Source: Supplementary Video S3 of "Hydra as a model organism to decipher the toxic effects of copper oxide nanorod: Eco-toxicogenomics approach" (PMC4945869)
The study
The authors expose Hydra magnipapillata strain 105 to copper oxide nanorods (CuO NR) in the culture medium and examine the animals at whole-body, cellular and molecular levels, including morphology, feeding, regeneration and growth.

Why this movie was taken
It is part of the feeding assay. Polyps kept for 24 h in 2.5 μM CuO NR, a dose the authors call sub-lethal, are offered live, freshly hatched Artemia nauplii as prey. Companion movies show feeding in normal polyps and polyps given reduced glutathione, a chemical that triggers the feeding response, instead of prey. A Hydra has a tubular body, a mouth region (hypostome) ringed by tentacles carrying stinging capsules, and a basal disc at the other end. Filmed through a stereo-zoom microscope as a single view, with no fluorescent marker. The file has 66 frames; frame interval and scale are not stated, and no clock or scale bar is printed.

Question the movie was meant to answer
How do polyps exposed to the nanorods behave when live prey are around them?

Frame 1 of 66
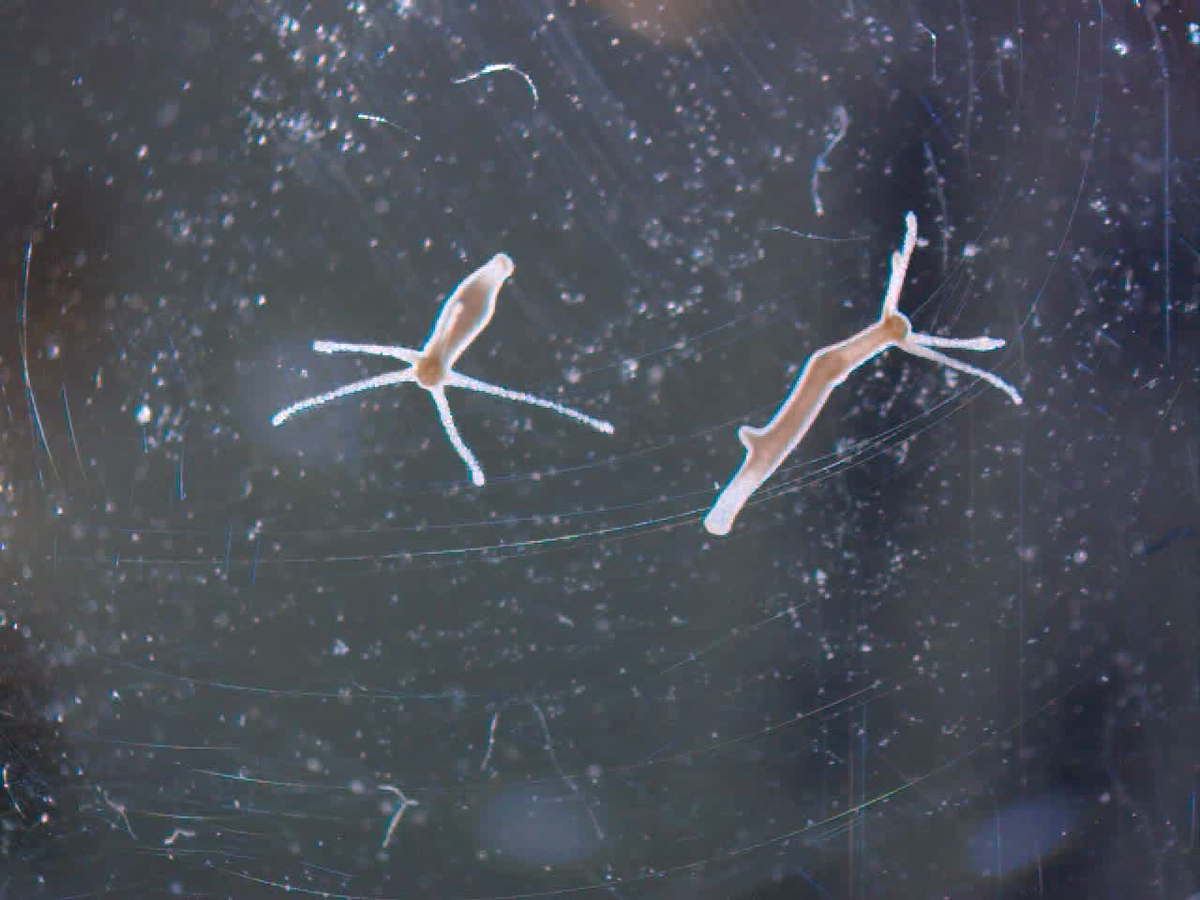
Each Hydra is a two-layered tube whose epithelial cells are also its muscle: contracting ectodermal fibres shorten the body and tentacles, and endodermal fibres, running around the tube, narrow and lengthen them. A nerve net coordinates both layers. In healthy polyps, prey that brushes a tentacle makes stinging cells discharge. The wounded prey leaks reduced glutathione, and the tentacles then bend inward and the mouth opens. Capture thus needs working stinging cells, chemical sensing, nerve conduction and muscle, and 24 h in CuO nanorods could damage any of them. Offering live prey tests the whole chain at once.

At the start, both polyps look intact and at rest. One has a short, plump body, so its ectodermal muscle is probably partly contracted; the other is extended, with a small bump low on its column that is probably an early bud. Their tentacles point away from the mouth with no feeding curl; four of the shorter polyp's splay outward and a fifth lies back along its own column. The tentacles are rather short and thick, with some blunt tips. The polyps in the companion prey movie, apparently unexposed, carry longer, finer ones, so this could be mild copper stress, though partial contraction would look similar. I cannot identify a nauplius on either animal, so neither is visibly handling prey yet.

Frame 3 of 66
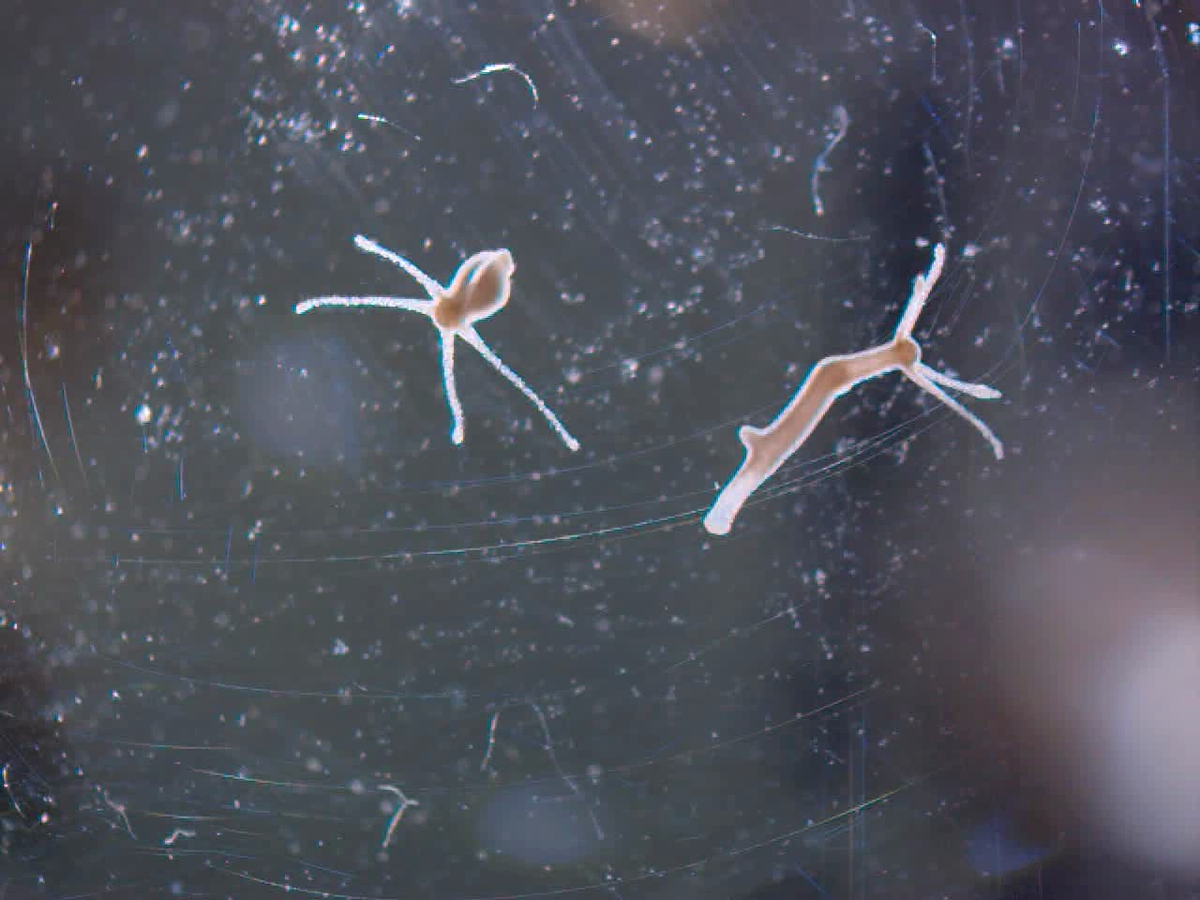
The shorter polyp contracts its body column, pulling its head toward the foot: the basal disc holds its place while the column shrinks to about 60% of its length and becomes rounder. Ectodermal muscle probably drives this, with enclosed fluid and tissue pushed outward as the tube shortens. Nearly all of the shortening is over by the intermediate frame and then holds. Healthy Hydra also contract spontaneously, through coordinated nerve-net firing (PMC8324302), so this shows working muscle but does not indicate copper irritation. The visible tentacles stay largely extended and point away from the mouth, so this is not a feeding curl.

The longer polyp keeps its foot and lower column still while its upper column bends progressively, carrying the head and tentacles along. Uneven muscle contraction could do this, as could water movement. A large out-of-focus object now enters nearby, probably the tool delivering prey; since the contraction came before it appeared, the object is not clearly its trigger. Neither polyp is seen holding a nauplius.

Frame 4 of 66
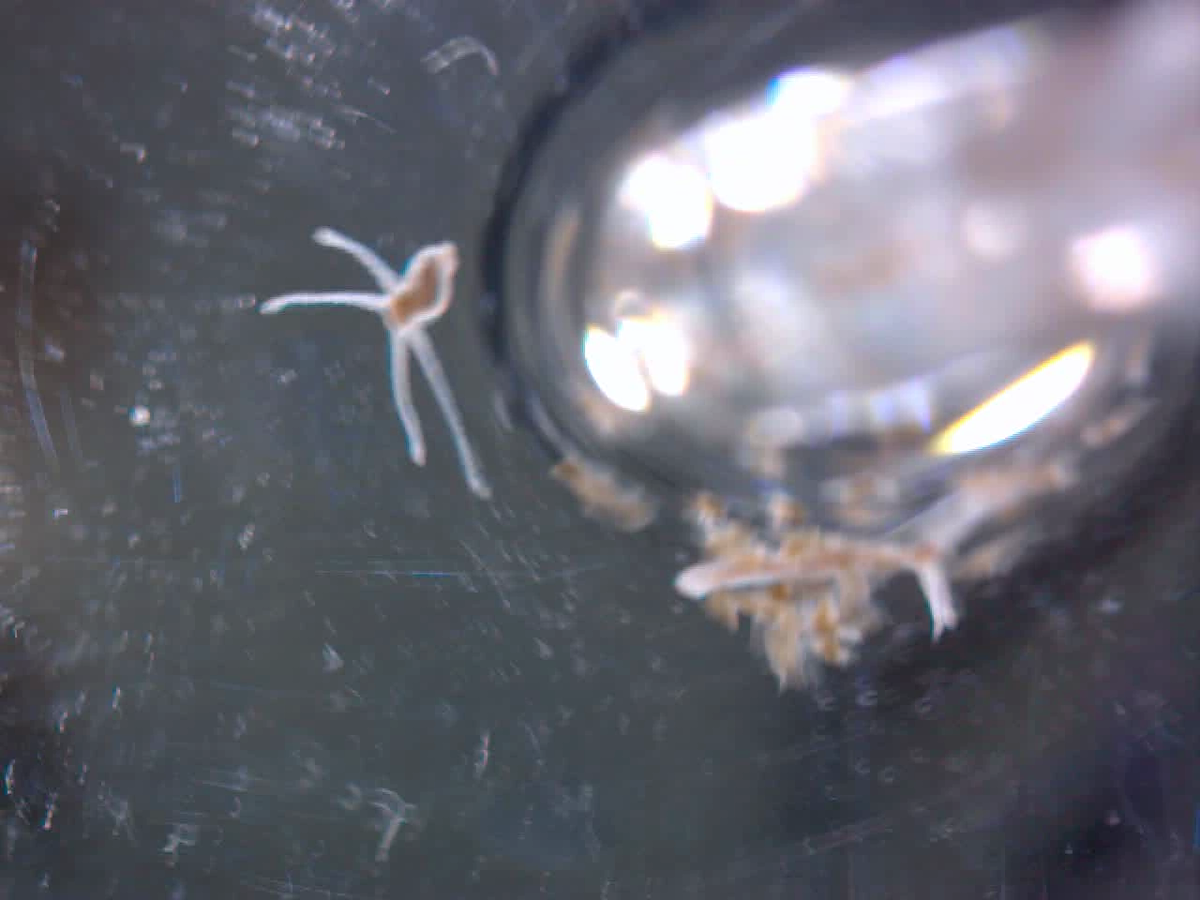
Prey now reaches the exposed polyps, so the feeding test proper begins. A large droplet or pipette tip delivers a dense clump of brownish bodies, almost certainly Artemia nauplii, over and around the column of the longer polyp. Contact here does not mean capture: the clump lies mainly along the column, whereas Hydra's main prey-catching stinging cells are on the tentacles. Its visible tentacles still extend away from the mouth. Blur and overlap hide any nematocyst discharge or attached prey.

The longer polyp's column has swung round into a new direction, most likely pushed by the inflow rather than by its own muscle. Both whole animals, feet included, also appear displaced, but debris lying around them is displaced too, more so close to the tool, as expected if the water surface curved by the tool bends the light. The apparent shift therefore does not show that either basal disc has lost its grip. The shorter polyp keeps its contracted body and outstretched tentacles. It is too early to call the missing tentacle curl a copper effect.

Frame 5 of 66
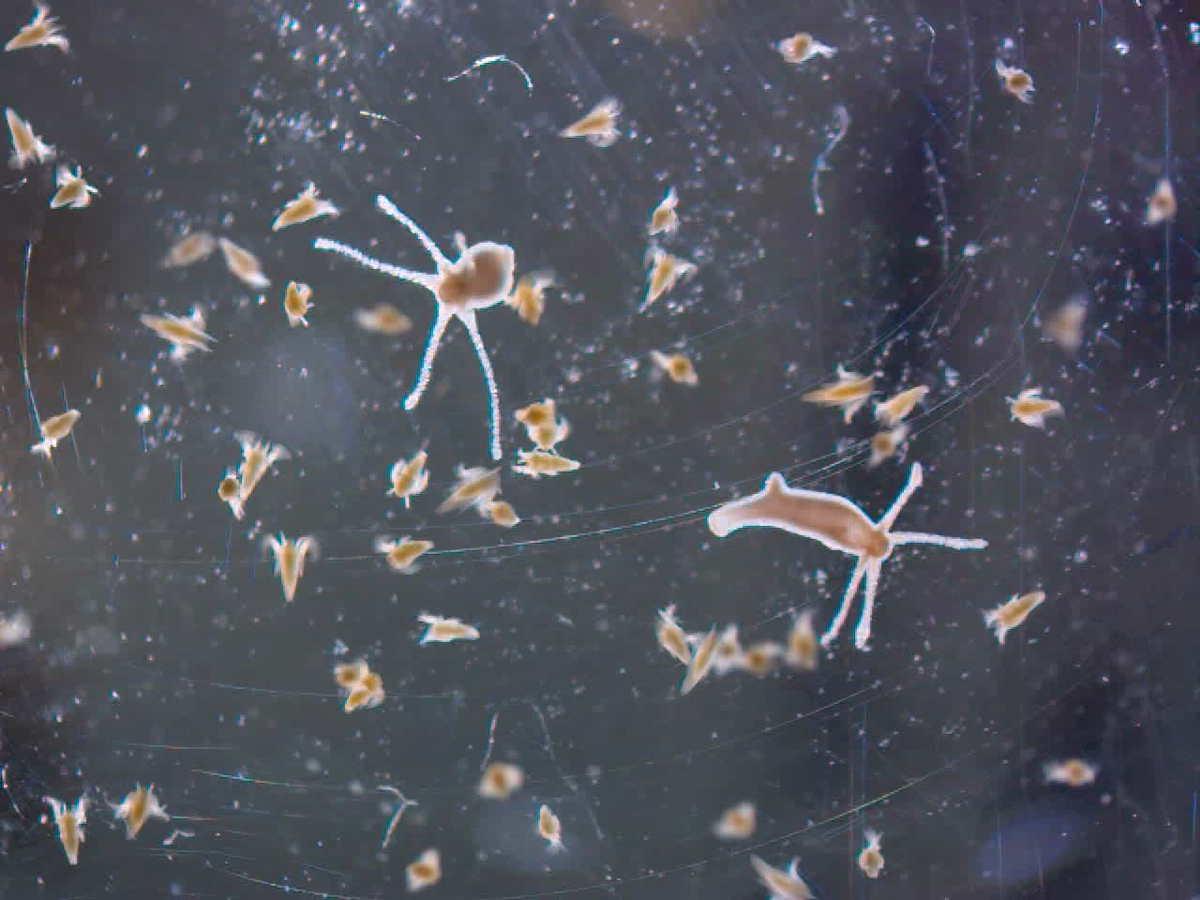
The nauplii are now spread around both polyps, so their tentacles have a real chance to catch prey. The delivery tool has gone and the dense clump has broken up, probably through both the inflow and the larvae's own antennal swimming. No nauplius from the clump remains on the longer polyp's column, so that earlier overlap was not capture.

Both polyps keep their tentacles straight and splayed, with no bend toward the mouth. In sharp focus the tentacle surface looks beaded, which fits battery cells still packed with stinging capsules, though this view cannot show whether the capsules can fire. One nauplius lies against the shorter polyp's rounded column, away from its tentacles, and several drift near a tentacle tip without clear attachment. The missing feeding curl may simply mean too few tentacle hits so far. Both feet sit where they were before the prey arrived, so the basal discs kept their grip through the inflow. The longer polyp pivots about its foot: its column and head have swung round while the disc stays put.

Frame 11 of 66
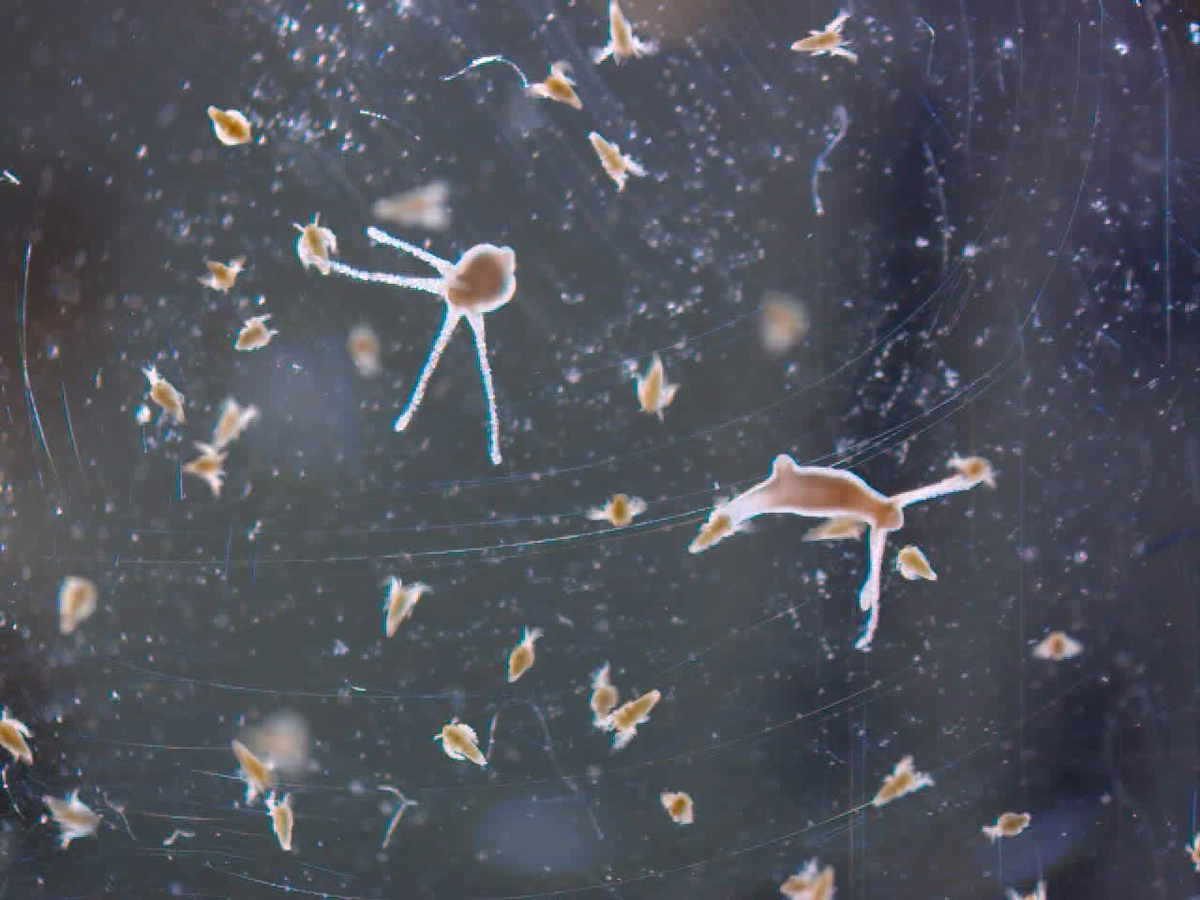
The exposed polyps now meet prey repeatedly, but their tentacles neither hold it visibly nor start a feeding response. Nauplii reach several tentacle tips of the shorter polyp and are gone a frame or two later. By the end, one nauplius touches a tentacle tip on each animal, too late to tell capture from passing contact. Failed stinging-cell discharge or poor prey retention could explain this, but glancing overlap at different depths could too.

The one lasting association is at the wrong end of the longer polyp. A nauplius comes to lie over its foot, then stays against the basal disc, with its antennae toward the polyp and its tail pointing out. The foot appears to taper toward it but stays at its place, though the larva hides the disc itself. Basal disc cells secrete the glue that attaches the animal (PMC5080974), so this may hold the larva. In the companion prey movie a nauplius lodges on a feeding polyp's foot in the same posture, so this is not in itself a sign of copper damage.

The longer polyp's tentacles draw together into two near-parallel groups, so they can still move, but none curls toward the mouth. The shorter polyp's column stays contracted.

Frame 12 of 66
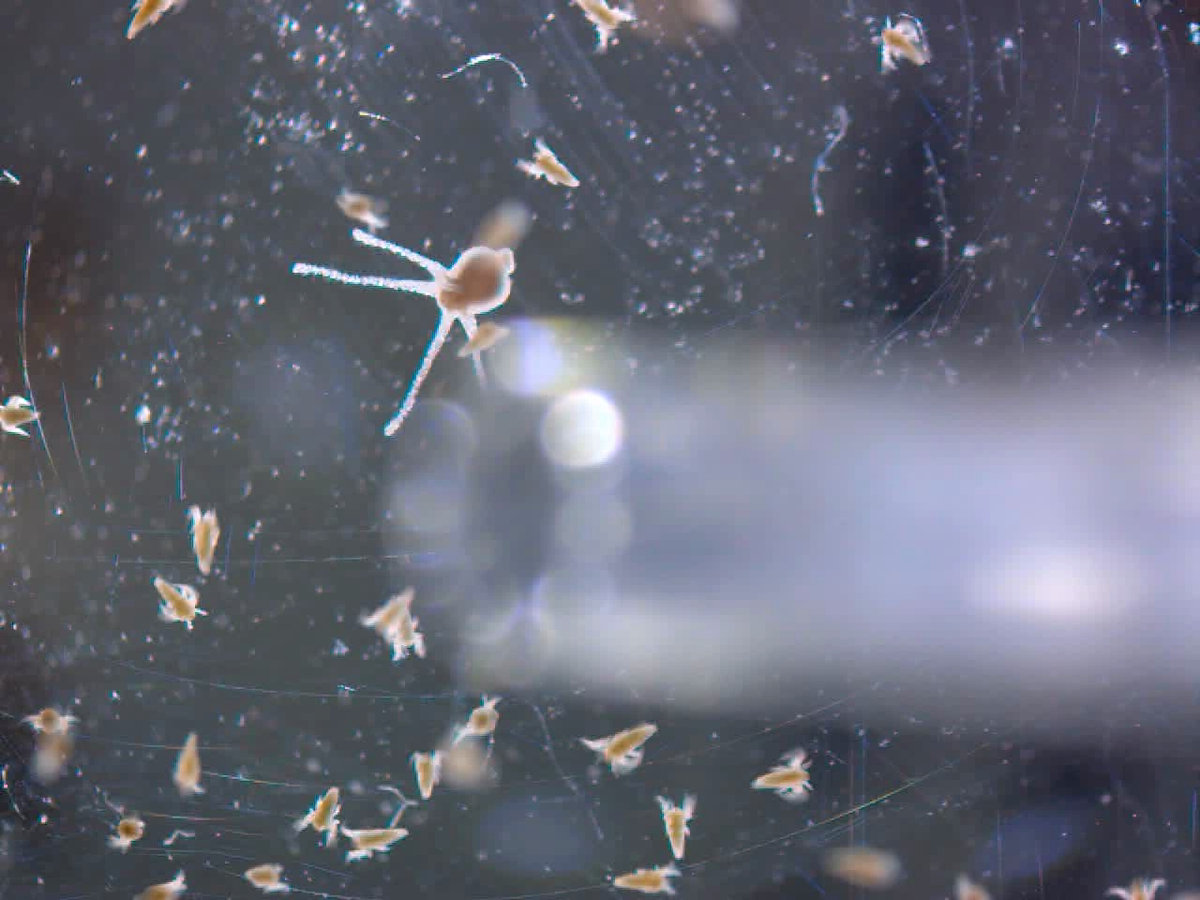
The shorter polyp fails to keep the nauplius that was touching its tentacle tip: that tip is now bare and the tentacle still straight, so the contact was not lasting capture. In healthy Hydra, discharged stinging capsules usually tether and paralyse such prey, so the loss would fit weak discharge or poor retention. A glancing touch, or overlap at different depths, would look the same.

A nauplius now lies across another tentacle near its base, close to the mouth. The other tentacles have not bent toward it and the column remains rounded, so there is still no sign of a coordinated feeding response. Whether this larva is held or merely passing in front cannot be judged yet.

The pipette has returned, out of focus, and covers the longer polyp, so the fate of the larvae at its tentacle and foot is unknown. It also veils the end of the shorter polyp's crossed tentacle, whose apparent shortening is therefore not evidence of contraction.

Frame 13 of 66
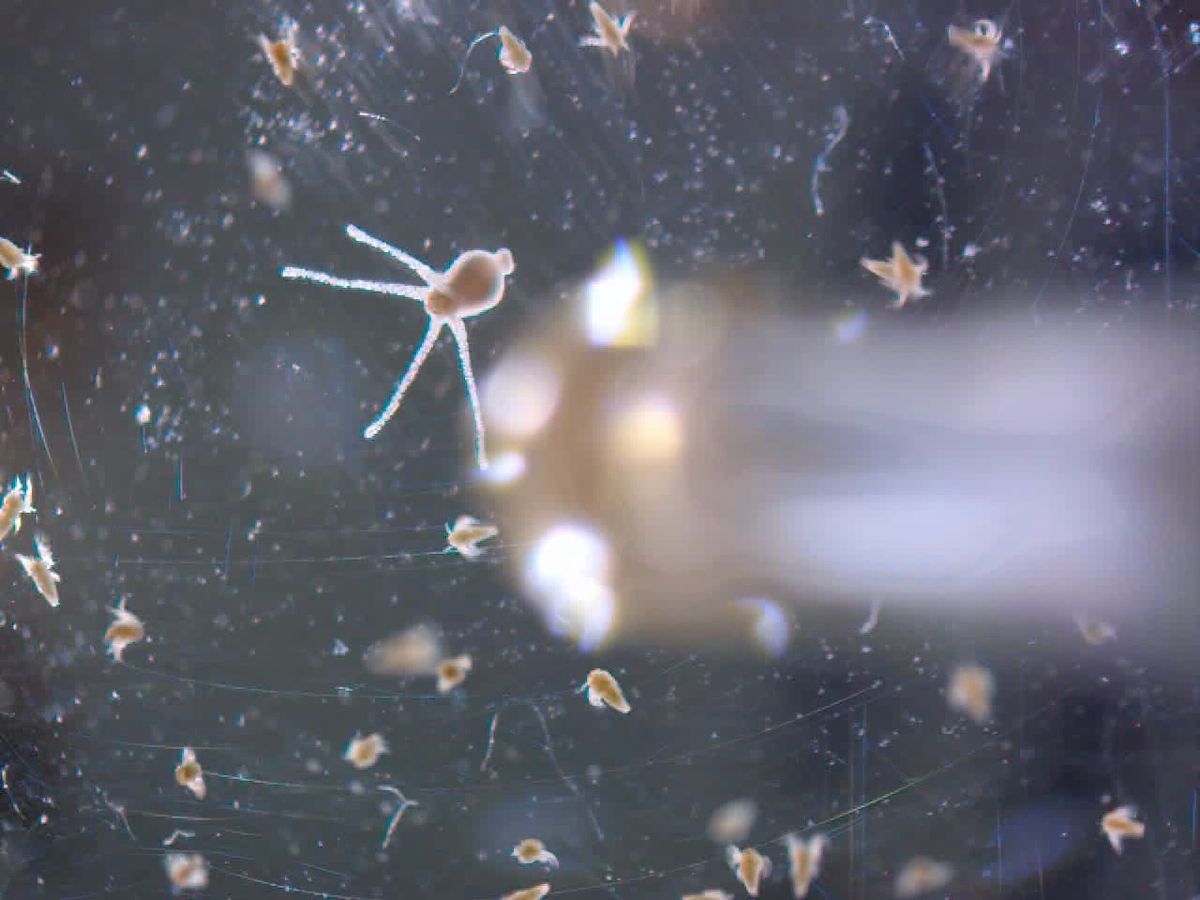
The shorter polyp does not keep the nauplius that lay across its tentacle base either. That tentacle is now bare and straight from base to tip, so the larva was passing or only briefly in contact. The tentacle's full length also supports reading its earlier shortening as veiling by the pipette. A larva leaving from so near the mouth fits poor stinging or retention, but it may simply have swum past at another depth.

The same polyp's head now stands out from the rounded column as a small mound between the tentacle bases, while the foot stays in place. The column has probably relaxed slightly, with circular endodermal muscle narrowing the neck, although a tilt of the head would look similar. No open mouth is discernible and all four visible tentacles remain splayed, so this is not a feeding response.

The pipette still hides the longer polyp, so its larvae cannot be followed.

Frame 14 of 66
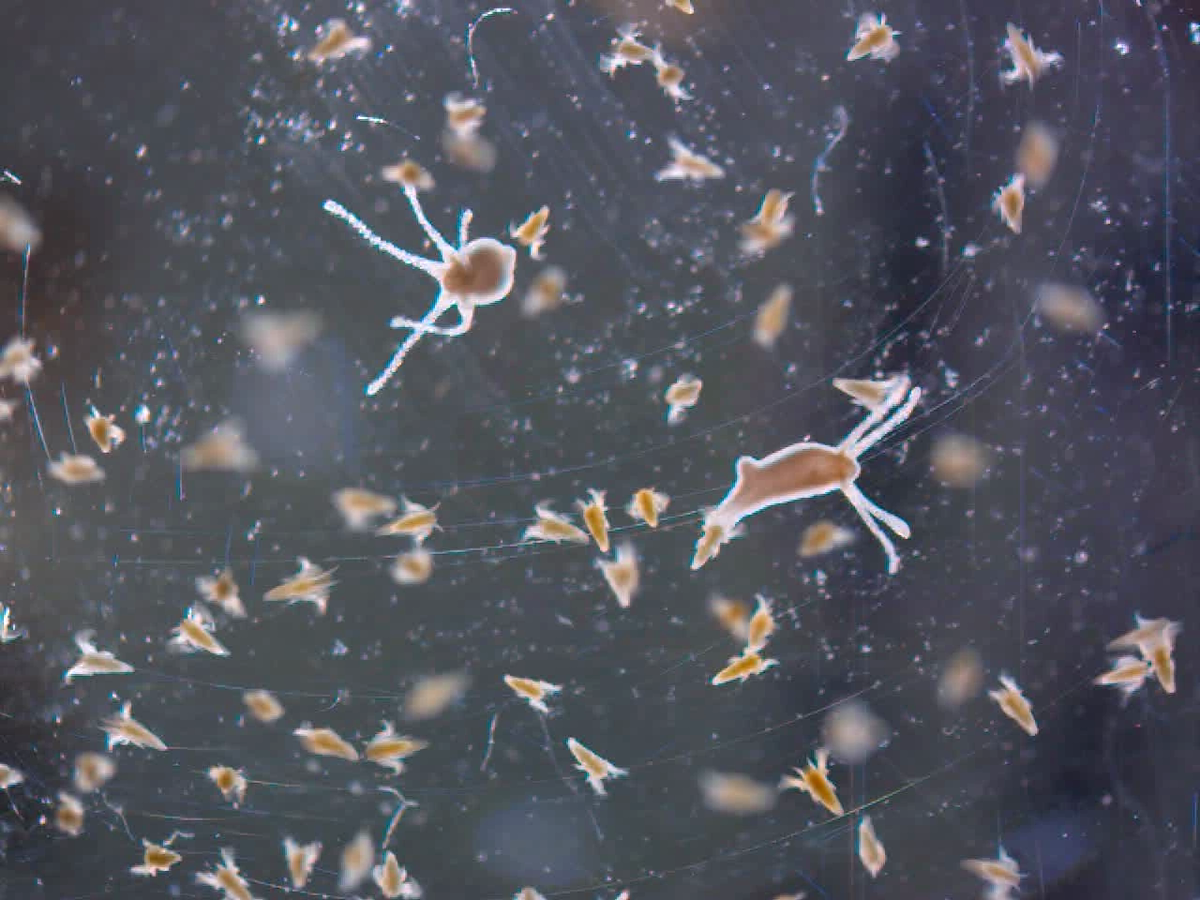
The prey supply has been topped up: the pipette has gone and far more nauplii now surround both polyps, so too little contact becomes a weaker explanation for the missing feeding response.

The longer polyp again has a nauplius against a tentacle tip and another at its basal disc, the same two places as before the pipette hid it. If these are the same larvae, both have stayed through the disturbance, which would mean some stinging or sticking capacity survives in the tentacle; replacement by newcomers is possible. Its tentacles remain straight in two groups, so even a held larva has not started inward bending toward the mouth.

The shorter polyp's head and tentacles have been swung about its anchored foot, probably by the inflow. Its fifth tentacle, which had lain foreshortened over the column, now sticks out to the side, and the foot stays in place, partly tucked behind the plumper column. A nauplius meets one tentacle tip. The lower tentacle whose tip had been at the pipette mouth now bends sharply across its neighbour, away from that prey. Mechanical disturbance by the pipette or local muscle contraction explains this better than coordinated feeding.

